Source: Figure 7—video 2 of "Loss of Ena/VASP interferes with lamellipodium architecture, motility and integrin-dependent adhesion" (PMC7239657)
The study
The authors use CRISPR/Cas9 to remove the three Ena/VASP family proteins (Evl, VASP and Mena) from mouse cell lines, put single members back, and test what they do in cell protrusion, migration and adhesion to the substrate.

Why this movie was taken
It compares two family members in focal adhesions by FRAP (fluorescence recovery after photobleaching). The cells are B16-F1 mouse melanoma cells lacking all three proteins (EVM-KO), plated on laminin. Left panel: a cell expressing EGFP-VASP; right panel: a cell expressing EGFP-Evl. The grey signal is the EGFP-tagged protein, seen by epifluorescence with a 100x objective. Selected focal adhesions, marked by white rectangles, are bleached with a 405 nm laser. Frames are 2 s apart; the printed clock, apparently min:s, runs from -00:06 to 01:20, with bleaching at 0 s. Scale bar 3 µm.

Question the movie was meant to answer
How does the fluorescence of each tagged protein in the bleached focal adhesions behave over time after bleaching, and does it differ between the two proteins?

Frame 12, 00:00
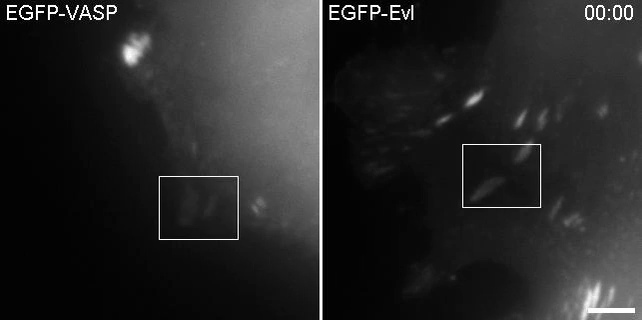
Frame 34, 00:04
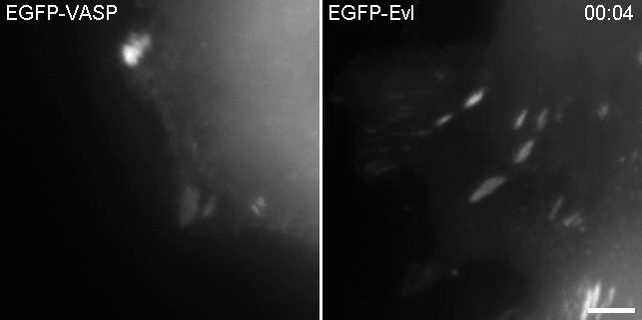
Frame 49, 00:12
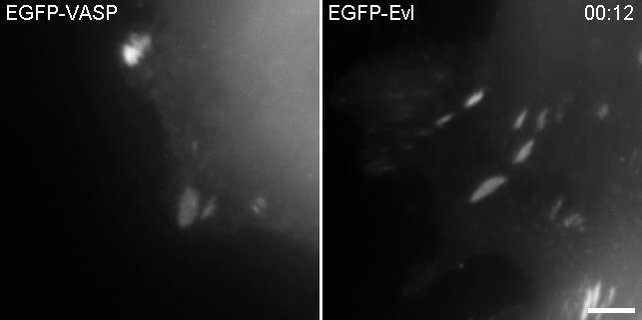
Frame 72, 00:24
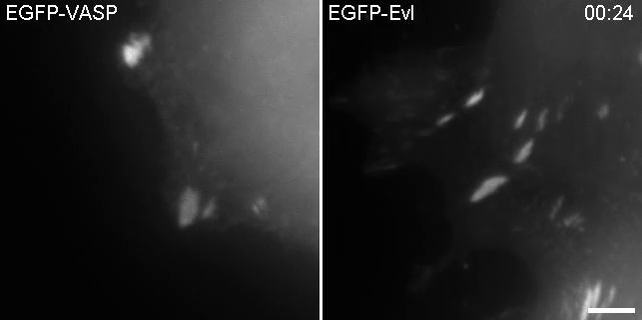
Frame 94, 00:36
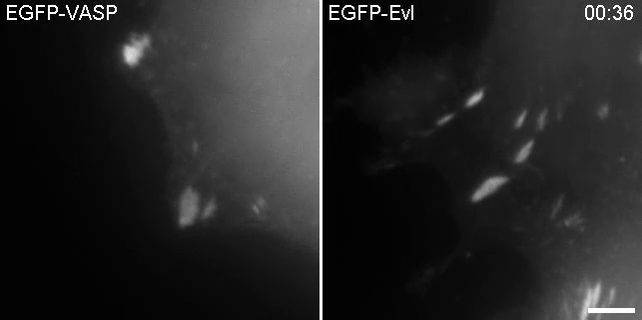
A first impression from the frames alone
An Evl adhesion lengthens and brightens while the membrane ahead of it withdraws. Seen: the smaller of the two slender adhesions nearest the thin lobe becomes longer (about 0.9 to 1.2 µm) and brighter, despite general fading, and extends toward the cell body as the lobe shrinks. Withdrawal is often expected to accompany loss of edge adhesion, so a gain of Evl there is notable. Inference: load moved from lost outer contacts may recruit Evl, perhaps through tension-dependent zyxin or vinculin. Thickening or focus change beneath the collapsing lobe could contribute.

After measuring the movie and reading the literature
One adhesion grows inward as cell edge withdraws
While a thin flap of one mouse melanoma cell pulls back, one of ten small Evl-labelled structures followed gains about 60% in signal and lengthens toward the cell body, which resembles ordinary adhesion maturation, though its cause could not be tested.

What cannot be tested comes first. The movie has one Evl cell, one retraction and one colour, with no force, actin or second adhesion marker, so any cause is inference.

The observation itself holds, in 1 of 10 unbleached Evl structures measured. A small adhesion behind a shrinking thin lobe lengthens from 0.95 to 1.19 µm and its peak rises from 75 to 96 grey levels above background over 86 s. Its integrated signal ends 1.63 times the pre-bleach value, and the gain remains after subtracting background from both flanks. The lobe edge withdraws about 3.5 µm in one band.

The change is polarised. The inner segment rises from 15 to 52, the outer one dims from 20 to 12. The inner end advances at 0.31-0.33 µm/min and the outer end creeps inward at about 0.1 µm/min, so part is translocation.

The other nine structures hold or fade (0.50 to 1.12 of pre-bleach). The larger adhesion directly in line behind does not gain. The outermost contact, at the withdrawing tip, is not lost: it narrows and gains a third in peak. That weakens the idea that load passed from lost outer contacts, although the faint fragment next to the adhesion does fade.

Timing is mixed. Growth and edge withdrawal both accelerate in two of three edge bands but diverge in the third, and there is no step-to-step coupling. The raw correlation is just two ramps.

A thicker lobe or focus change is not fully excluded. Lobe-side background rises along with the adhesion, and a local optical effect would affect only this structure. Against it, growth is confined to one end and the adhesion broadens rather than sharpens. TIRF would be needed.

The best account, at about 55%, is ordinary maturation: axial growth at the inner end, probably along an actin bundle. Published elongation is about 0.15 µm/min with flow about 0.3 µm/min (PMC3726642). Maturation coupled to protrusion-retraction cycles is described (PMC4167701), although another study found no link between new adhesions and retraction (PMC2535565). Why only this adhesion grew is unexplained. The bleach laser may have provoked the retraction; three pre-bleach points cannot tell.

No other movie offers a replicate; the one opened has no retraction and is too short. The source paper shows this cell in Figure 7-figure supplement 2A but discusses or plots the event nowhere that I read. What is left as new is one anecdote with Evl.

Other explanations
1. Load moved from lost outer contacts recruits Evl (the reader's idea), about 15%. For: the fragment just outside B fades (integrated 0.59, peak 0.38) as B grows, and growth and edge both accelerate in 2 of 3 bands. Against: the third band goes the other way and there is no step-to-step coupling; the outermost contact F is not lost during the movie and gains peak; A gains nothing; PMC3726642 reports elongation rate unchanged with tension cut by up to 75%. No force readout.
2. Lobe thickening or focus change as main cause, about 15%. For: epifluorescence; B sits at the lobe margin and lobe-side background rises with B (rho 0.96); B is the one structure affected, as a local optical effect would predict; the lobe looks blurred. Against: gain survives two-sided subtraction, is confined to the inner end, and B broadens rather than sharpens. Needs TIRF or a volume marker.
3. Sliding or merger, about 7%. Some sliding is seen and the outer third dims, so part of the shift is translocation. Sliding alone cannot raise the integral 1.6-fold; no second object merges at the inner end in the kymograph.
4. Response to the 405 nm bleach, about 8%. Nearby cytosol dimmed (about 25 -> 18). Three pre-bleach points over 4 s give no baseline, and there is no unbleached cell to compare; retraction itself could be laser-provoked.

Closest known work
Nearest opened: PMC3726642 (passages): U2OS adhesions elongate along an actin bundle at about 0.15 µm/min, flow about 0.3 µm/min, rate insensitive to tension above a threshold. Same: axial growth at a comparable rate. Differs: paxillin, many minutes, not tied to spontaneous retraction.
PMC4167701 (passages): beta3-integrin filopodia adhesions mature only where the nearby lamellipodium cycles between protrusion and retraction; says focal adhesion maturation is coupled to such cycles. Differs: integrin marker, filopodia, REF52.
PMC2535565 (passages): new adhesions appear in both advance and retraction, no correlation with retraction; speaks against a special link.
PMC6639384 (passages): zyxin/VASP dynamics depend on adhesion location and orientation; no Evl-during-retraction result in the passages read.
PMC11217342 (passages): local contractility gives sliding with disassembly, the opposite outcome.
PMC8942371 (passages): traction in retraction cycles, no Evl seen.
PMC6891092 (Puleo 2019): could not be opened; it may already cover Evl in maturation.
Left as new: only the anecdote that Evl signal, in one adhesion, rises at the inner end over 80 s during a retraction.

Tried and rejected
Stage drift: adhesion C stays put (519.9 -> 520.7) while B's centroid moves about 4 px. Repeated frames collapsed to 44. Global brightening: most structures fall or hold. Saturation: raw B peak at most about 130 of 255. First axial FWHM (0.62 -> 1.17 µm) exaggerates lengthening because its background included neighbour A; fixed-threshold lengths grow less, 1.17 -> 1.47 µm at the highest threshold. Rank correlation with time or lobe: uninformative for two ramps; raw r 0.95-0.99 collapsed on differencing. Lobe-area threshold unreliable early. The bleached adhesion's inner end also ends 0.3 µm further in (3.28 -> 3.58 µm), but its recovery confounds growth, so it is not counted. VASP panel: bright unbleached adhesion lost signal (81k -> 66k), but geometry is unmatched, so no Evl-versus-VASP claim.

